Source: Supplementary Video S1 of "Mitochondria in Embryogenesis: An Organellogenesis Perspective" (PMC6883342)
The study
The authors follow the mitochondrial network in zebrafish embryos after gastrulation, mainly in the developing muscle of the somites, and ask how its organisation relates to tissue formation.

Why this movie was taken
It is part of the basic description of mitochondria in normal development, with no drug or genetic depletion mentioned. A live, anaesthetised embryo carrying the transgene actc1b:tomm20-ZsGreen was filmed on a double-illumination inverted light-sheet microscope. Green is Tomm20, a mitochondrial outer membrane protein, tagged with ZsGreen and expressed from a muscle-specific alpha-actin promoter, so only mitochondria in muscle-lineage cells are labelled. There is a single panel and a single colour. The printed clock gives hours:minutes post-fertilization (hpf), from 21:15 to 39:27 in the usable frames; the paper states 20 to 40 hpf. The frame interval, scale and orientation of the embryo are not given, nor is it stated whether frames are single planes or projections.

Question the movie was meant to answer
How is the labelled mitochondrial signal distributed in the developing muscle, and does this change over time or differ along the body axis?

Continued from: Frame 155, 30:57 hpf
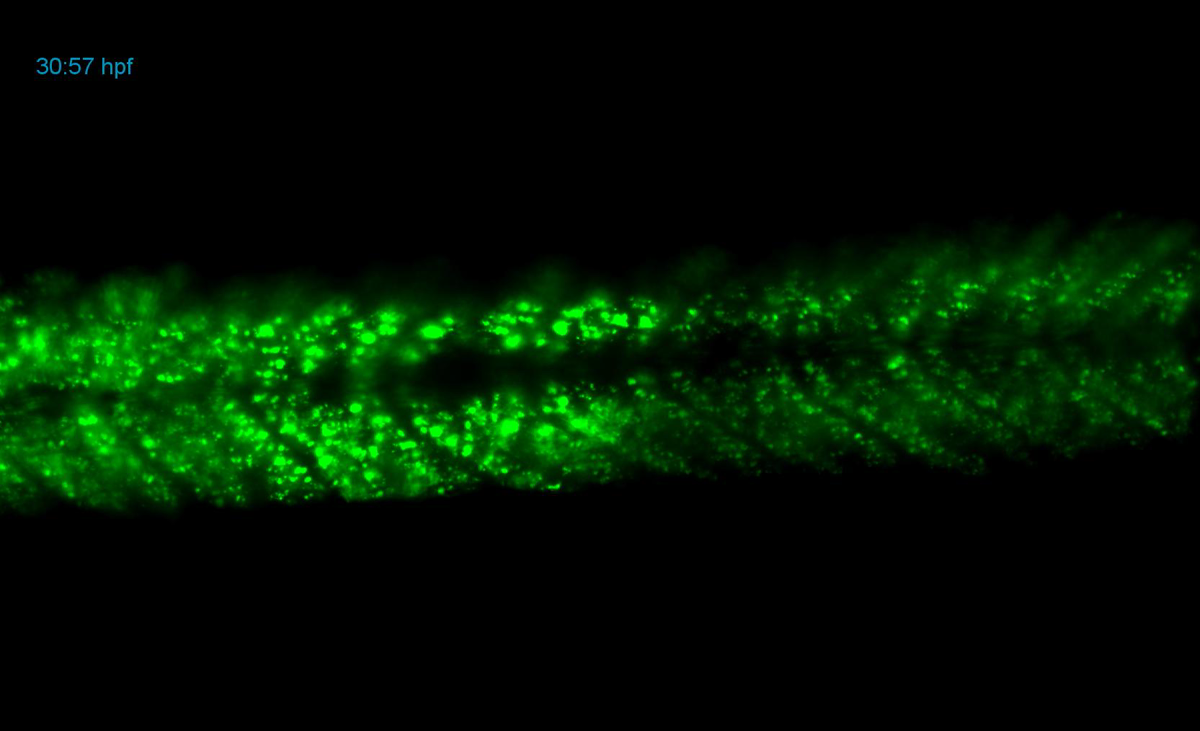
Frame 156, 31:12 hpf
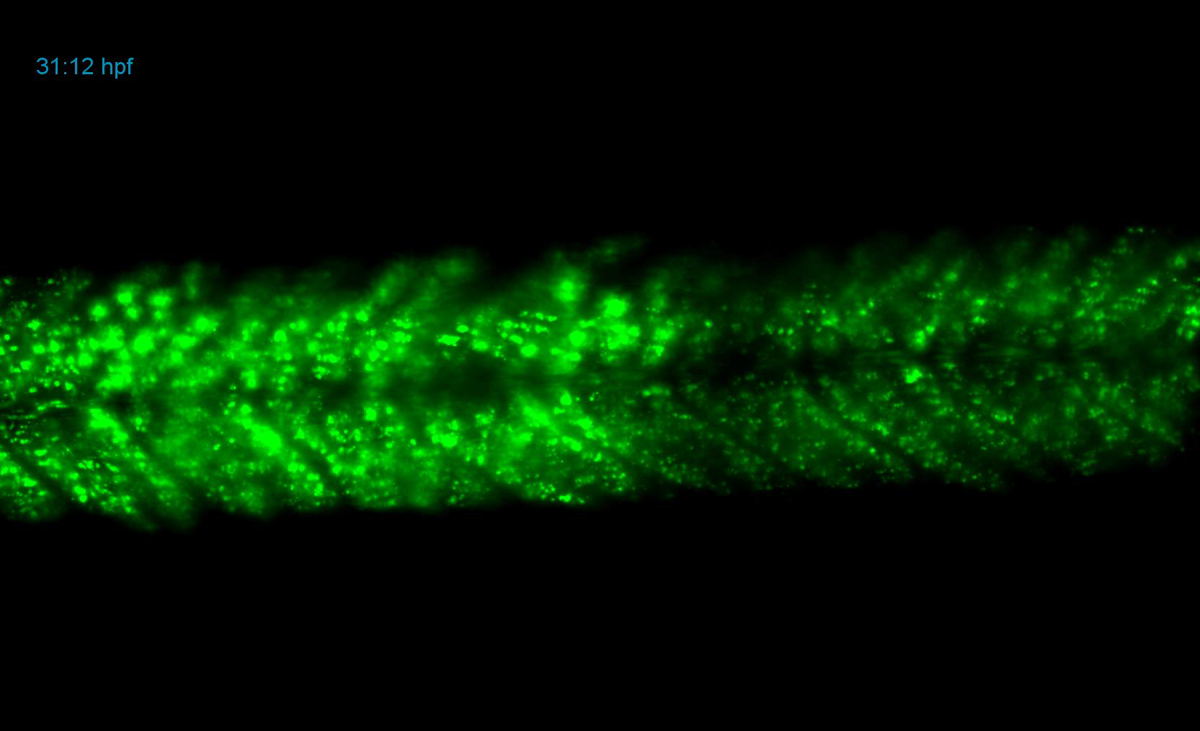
More of the older trunk muscle now lies within the sampled depth, probably because the tilt toward superficial muscle continues. Haze fills both halves of several myotomes at once, much of the axial band dims into a narrow gap, and blurred oblique bands appear along one outer margin. Fifteen minutes is too short for new reporter to explain so broad a gain, so this is not evidence of mitochondrial biogenesis. Near the head end, oblique gaps flanked by Tomm20-ZsGreen become crisper, so the segmental arrangement persists there.

In one mid-trunk myotome beside the axial band, several beads now line up in short axial rows, consistent with mitochondria strung along elongated fibres, though fibres are unlabelled. Nearby, some coarse clumps keep defined edges while others broaden into soft blobs. The first group still fits real clustering; the second is probably defocus, not swelling.

Tail myotomes keep their fine puncta and chevrons, with no clear maturation.

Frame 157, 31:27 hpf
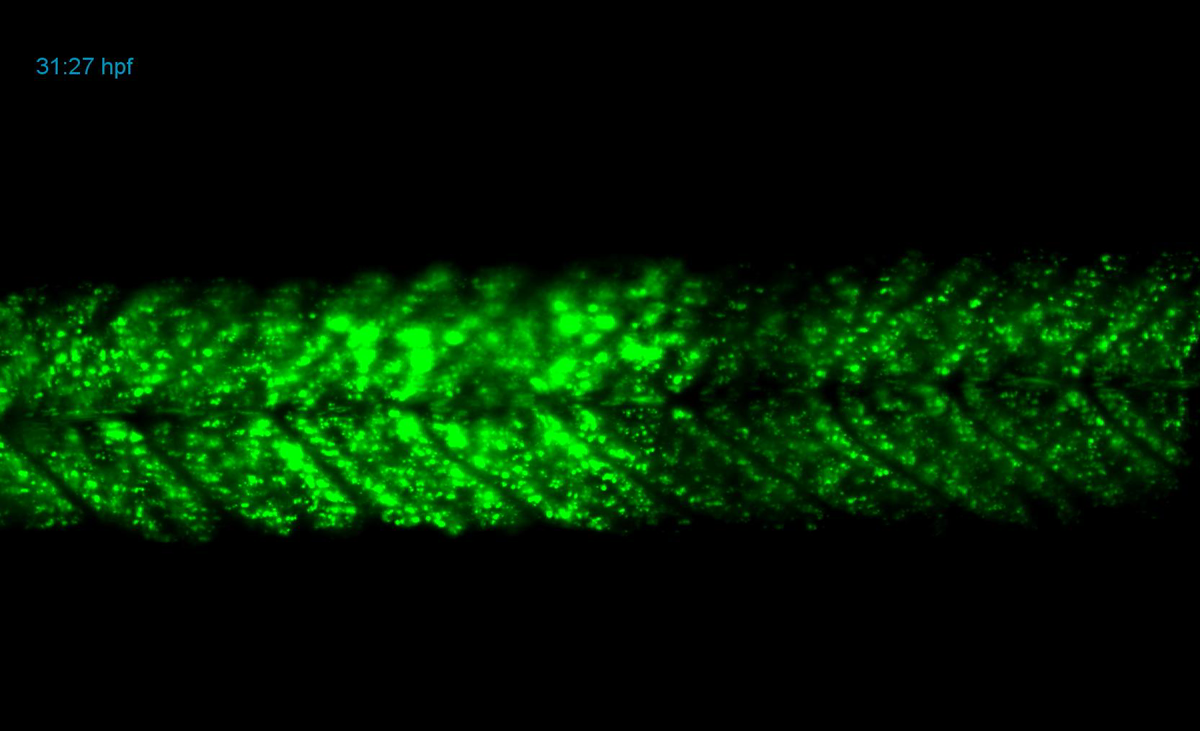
Much more of the myotome series now lies in the sampled plane, revealing nearly continuous chevrons from trunk to tail. So many segments sharpen together within 15 minutes that the embryo, or the imaging depth, must have shifted; muscle did not build this pattern in that time. The axial band narrows to a thin seam at the chevron apices, probably the horizontal myoseptum. Fine Tomm20-ZsGreen streaks along it strengthen the case for mitochondria lying along fibres there, possibly in muscle pioneers.

Paired rows still flank the probable myosepta, and one elongated cluster beside an oblique gap persists, shifted tailward with its myotome, so that clustering near fibre ends is probably real. Coarse clumps toward the head give way to finer puncta, so many there were probably defocus, while others stay large in mid-trunk.

The tail's label looks finer and weaker even now that both regions are sharp, but its weakness is not a reliable axial difference. Since 29:57, myotomes moving tailward have dimmed as they reached the abrupt edge and brightened again beyond it, so uneven illumination or image joining probably sets that edge.

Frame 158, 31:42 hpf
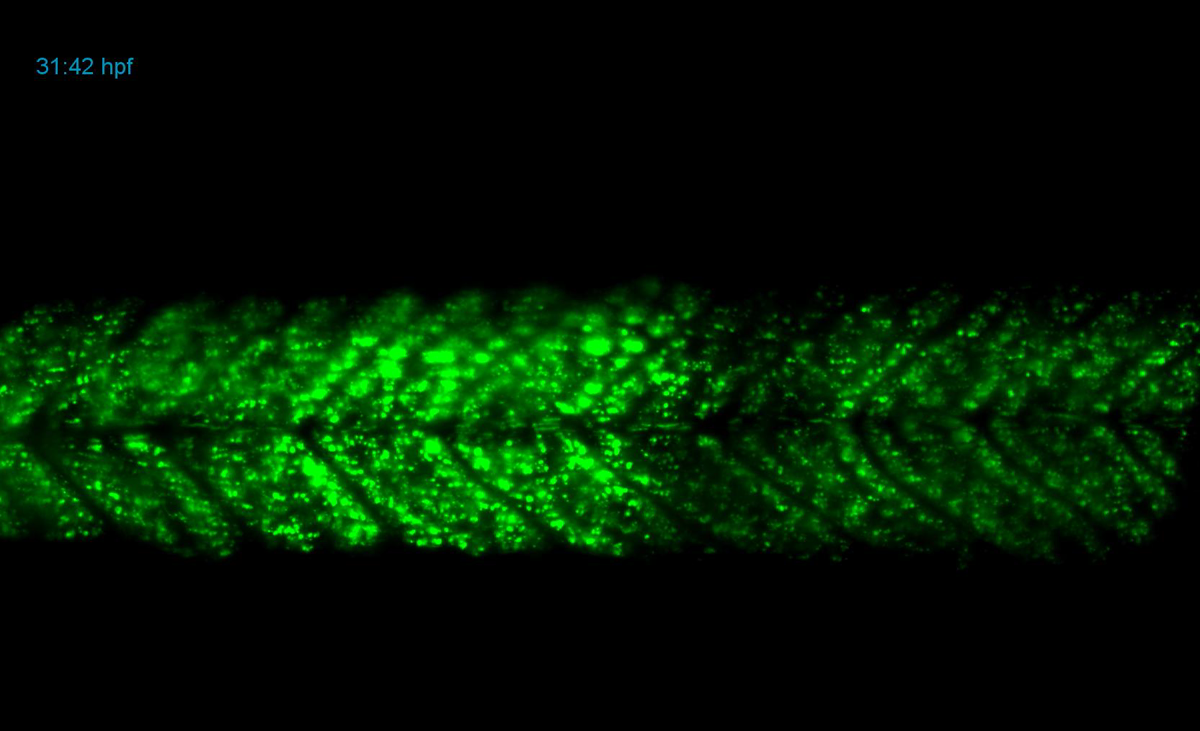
The older trunk muscle comes into sharper view, and its mitochondria now look more finely divided than they had seemed. In one half of the mid-trunk myotomes, broad Tomm20-ZsGreen clumps give way to smaller beads and axially elongated blocks. Mitochondrial fission or dispersal could do this, but neighbouring myotomes sharpen too, so a change of depth is likelier. I therefore gave too much weight to these clumps as real clusters; blur and saturation probably enlarged many. The elongated cluster beside an oblique gap keeps its place in its myotome, still favouring genuine crowding near fibre ends.

At the probable horizontal myoseptum, several thin axial streaks now lie stacked in parallel within one mid-trunk segment. This is the clearest sign yet of mitochondria lying along fibres, perhaps between myofibrils, though only locally; most label remains punctate.

Trunk and tail chevrons shift tailward together, which indicates whole-embryo movement. The tail stays finer and weaker in label.

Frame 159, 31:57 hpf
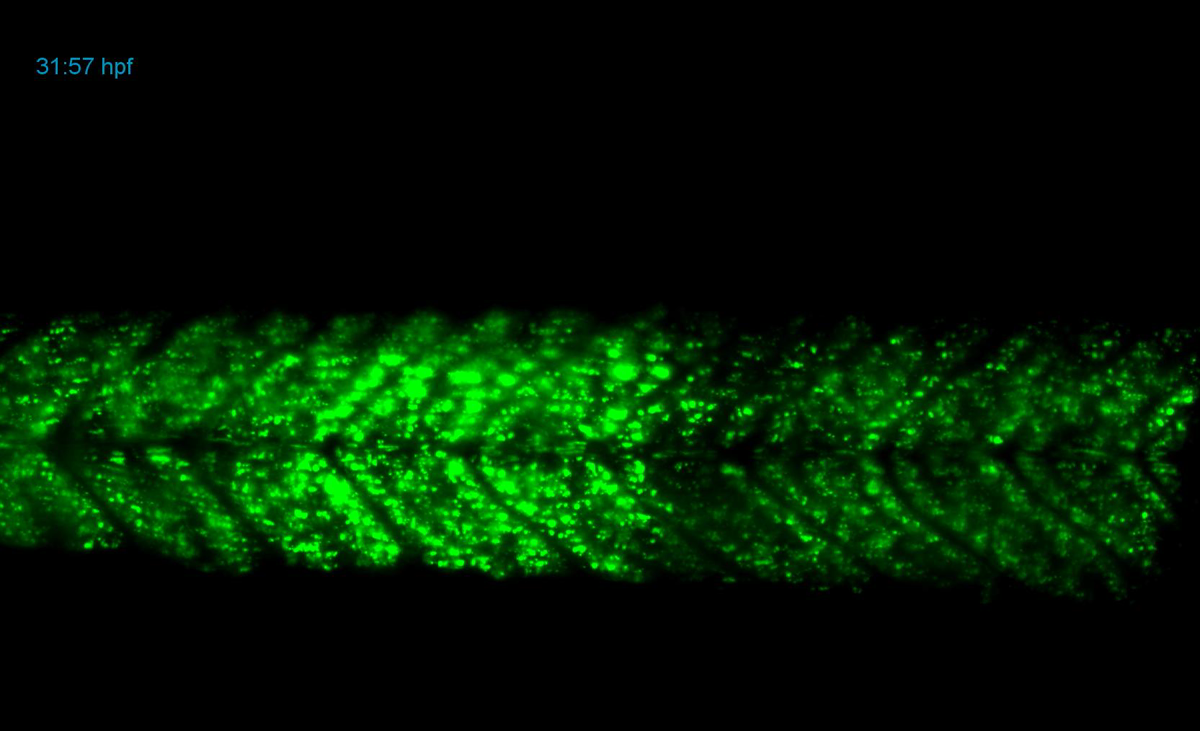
The muscle mitochondria mostly hold their arrangement while the embryo shifts tailward and tilts slightly; trunk and tail chevrons advance by similar amounts, as expected when 15 minutes is too short for slow elongation to show. The stacked axial streaks at the probable horizontal myoseptum travel with their segment and stay parallel, which makes them a lasting structure and strengthens the case for mitochondria lying along fibres there. The elongated cluster beside its oblique gap and several blocky clumps in the opposite half also keep their relative positions. Whatever their true size, these mark stable mitochondria-rich places, not groups dispersing within minutes.

In some mid-trunk myotomes, fine puncta resolve into short axial rows away from the midline, while nearby oblique rows thicken. Such mixed changes suggest altered depth or signal rather than fusion or growth.

The abrupt step to weaker tail label now cuts almost straight across an oblique myotome and does not seem to move with the tissue, which further favours illumination or image joining over muscle biology as its cause.

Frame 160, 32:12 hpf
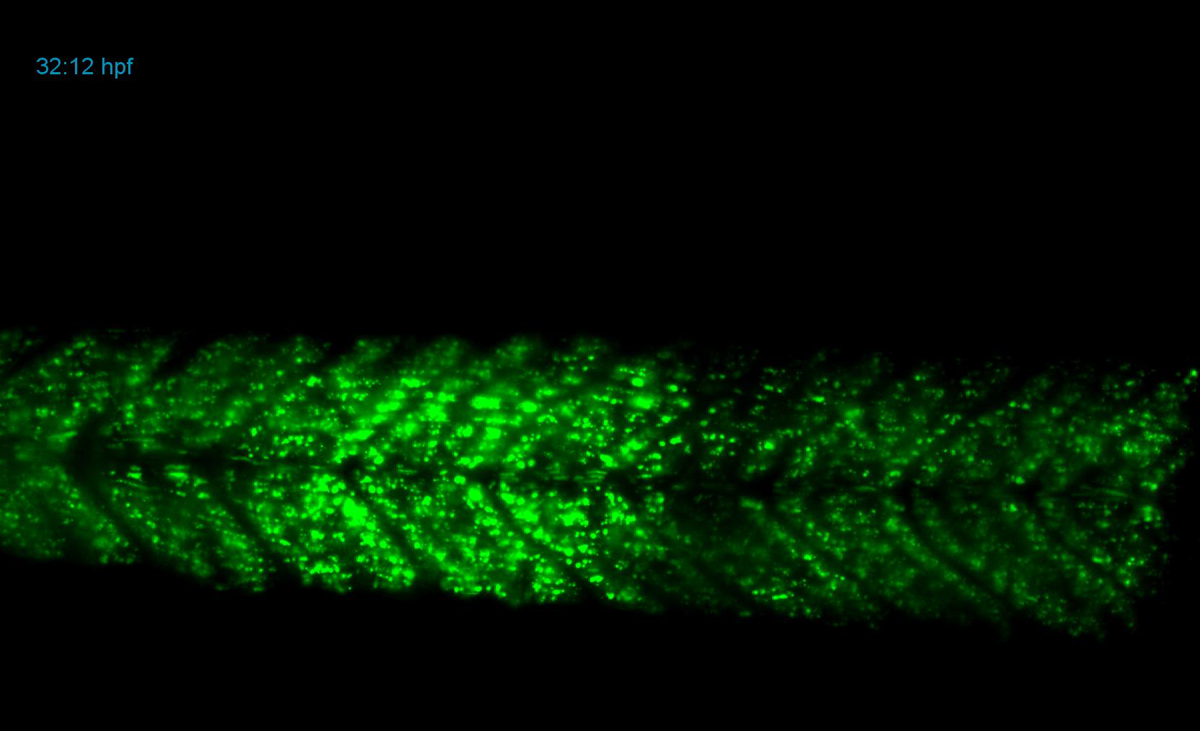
The muscle keeps its mitochondrial arrangement while the whole embryo moves. Trunk and tail chevrons shift tailward by similar amounts, and the axis swings slightly downward toward the tail, so repositioning explains this interval better than elongation.

In one half of the mid-trunk myotomes, bands of coarse Tomm20-ZsGreen clumps break into smaller, separate blocks. Their main members hold their relative positions, so a thinner or different depth sample, or less saturation, is likelier than mitochondrial fission. The elongated cluster beside its oblique gap also looks smaller but stays put, supporting a real mitochondria-rich site of overstated size.

At the probable horizontal myoseptum, the stacked axial streaks persist, and similar streaks are now clearer in neighbouring segments and toward the head. Repetition from segment to segment suggests a regular feature of the muscle there, probably mitochondria lying along elongated fibres, rather than one unusual cell. Away from this seam most label remains punctate.

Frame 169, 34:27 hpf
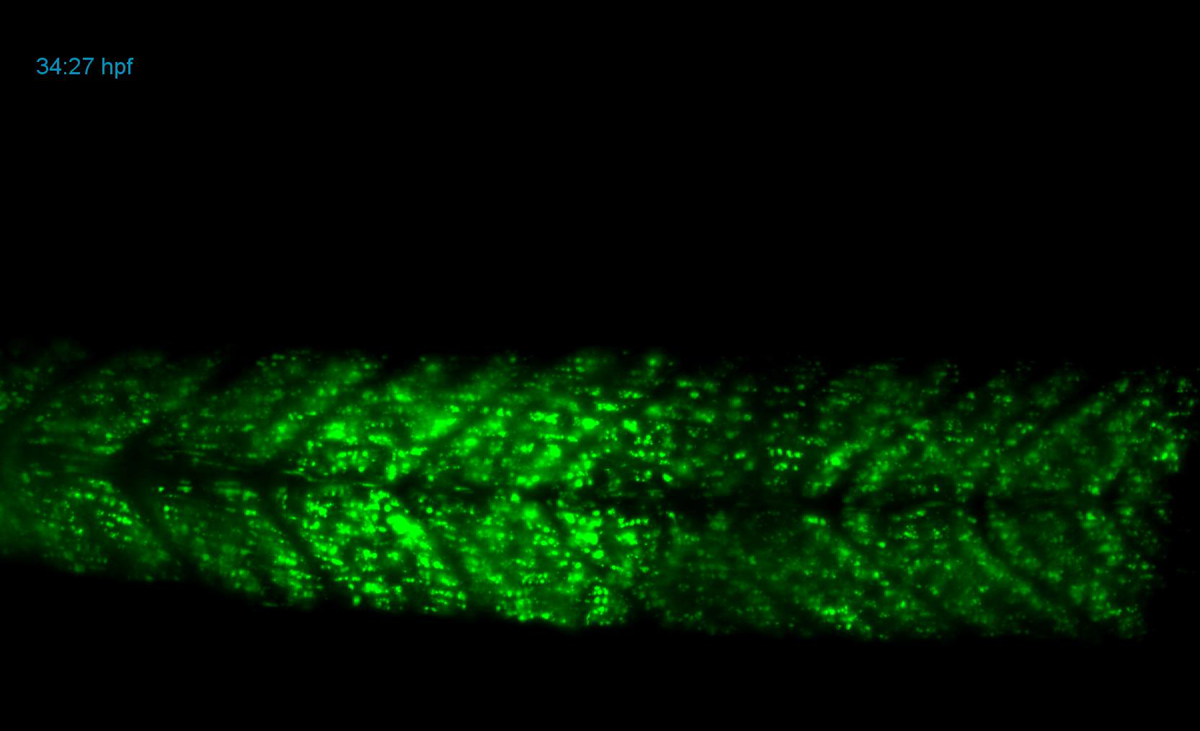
The trunk and tail are probably still elongating slowly. Over this longer interval every chevron moves tailward, but those nearer the tail travel farther than those toward the head, although a change in tilt could mimic this. The step to weaker tail label stays almost fixed while myotomes move past it, further evidence that illumination or image joining, not muscle biology, sets that boundary.

Within the mid-trunk myotomes, many Tomm20-ZsGreen clumps give way to finer beads, and short axial rows become easier to see away from the midline, in places stacked like rungs. This could be mitochondria gradually lining up along fibres, perhaps between growing myofibrils. However, some stacks were already visible early in the interval, and patches of haze elsewhere show that sampling depth also changed. The elongated cluster beside its oblique gap persists for more than two hours, so that mitochondria-rich site is long-lived. Fine axial streaks remain along the probable horizontal myoseptum toward the head, though dimmer.

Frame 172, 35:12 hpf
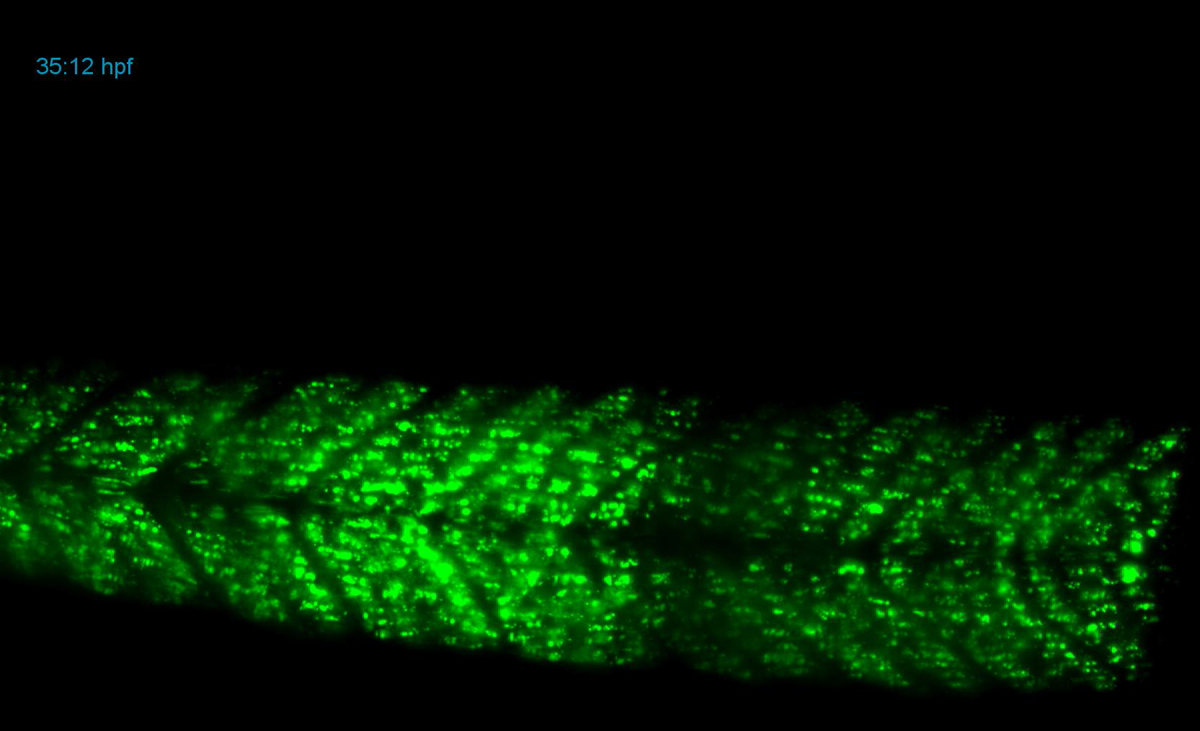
The muscle keeps its mitochondrial layout while the embryo is repositioned. All chevrons move tailward and the tail swings sideways, and tail chevrons move slightly farther than trunk ones. The labelled axis lengthens by about 1% in these 45 minutes, which fits the slow elongation suspected earlier but is small beside the whole-embryo movement. Toward the head, myotomes in one half gain crisp axial rows of Tomm20-ZsGreen beads as parts of the other half grow hazier, which suggests a slight roll through the sampled depth.

Axial rows now recur across many trunk myotomes, with some adjacent rows stacked in parallel. Mitochondria organised along fibres therefore look widespread, not confined to the probable horizontal myoseptum, though better sampling may have revealed rows already present.

The long-lived cluster beside its oblique gap lengthens into a band along that boundary. Mitochondria may be accumulating near the fibre ends there, but surrounding haze also brightens. At the tailmost visible edge, large clumps brighten by 34:42 and then travel with the tissue; so rapid a start suggests a depth change revealing existing clusters, not biogenesis.

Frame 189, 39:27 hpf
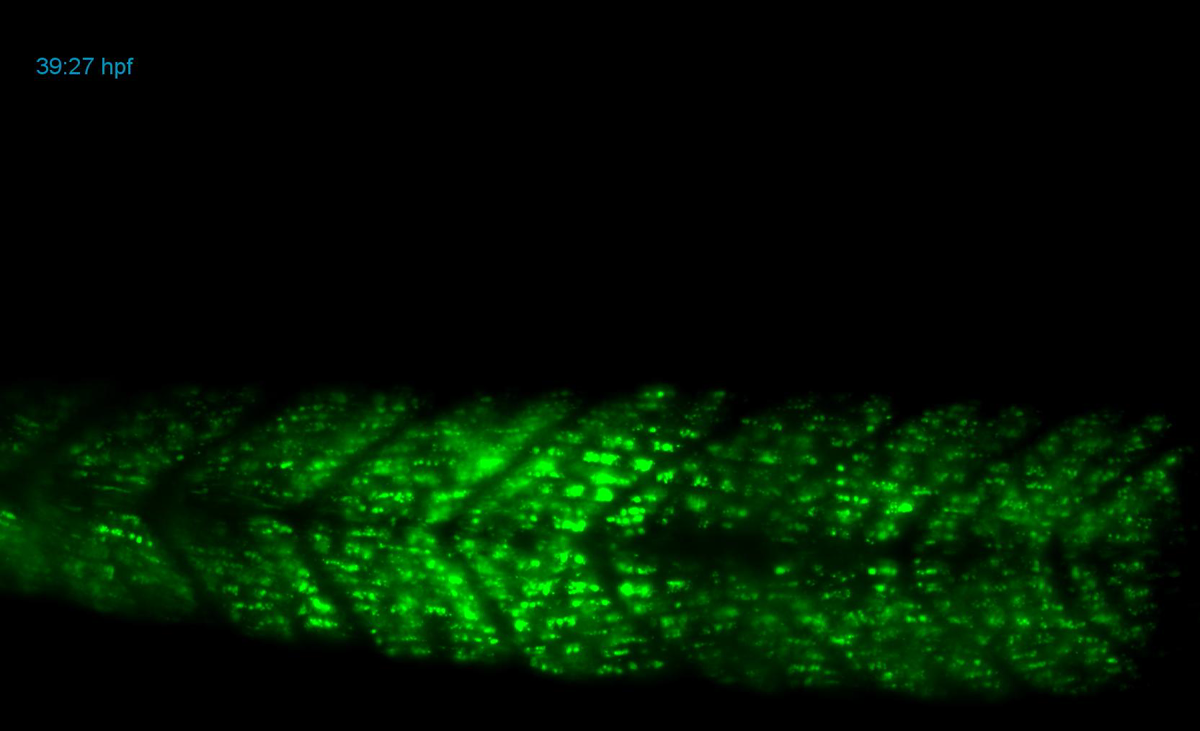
The myotomes end the movie with their clearest fibre-like mitochondrial order: short axial rows of Tomm20-ZsGreen beads, often stacked in parallel, between sharply defined oblique gaps that are probably myosepta. Similar rows persist through the preceding hours, so this order is lasting, consistent with mitochondria lying along fibres and perhaps between myofibrils. Their head-to-tail direction suggests superficial slow fibres, which in other zebrafish work lie parallel to the axis over oblique fast fibres (PMC10713478). The rows remain short and beaded, not continuous.

The final gain in clarity comes mostly between 37:57 and 38:42, as the headward trunk dims, which suggests a depth change, not sudden realignment; bead alignment along the axis rises only slightly across that step. The long-lived band beside its oblique gap fades in the same step, leaving mostly separate beads, so its lengthening was weak evidence of mitochondria accumulating near fibre ends. Broad dimming and partial recovery around 36:42 likewise argues against mitochondrial loss.

Tail chevrons move farther tailward while the headward trunk barely moves, lengthening the labelled axis by about 4% in just over four hours. Elongation therefore probably continues at about 1% per hour, slower than near 24 hpf. Trunk and tail brightness now differ less, further weakening any claim of an axial difference in mitochondrial abundance.

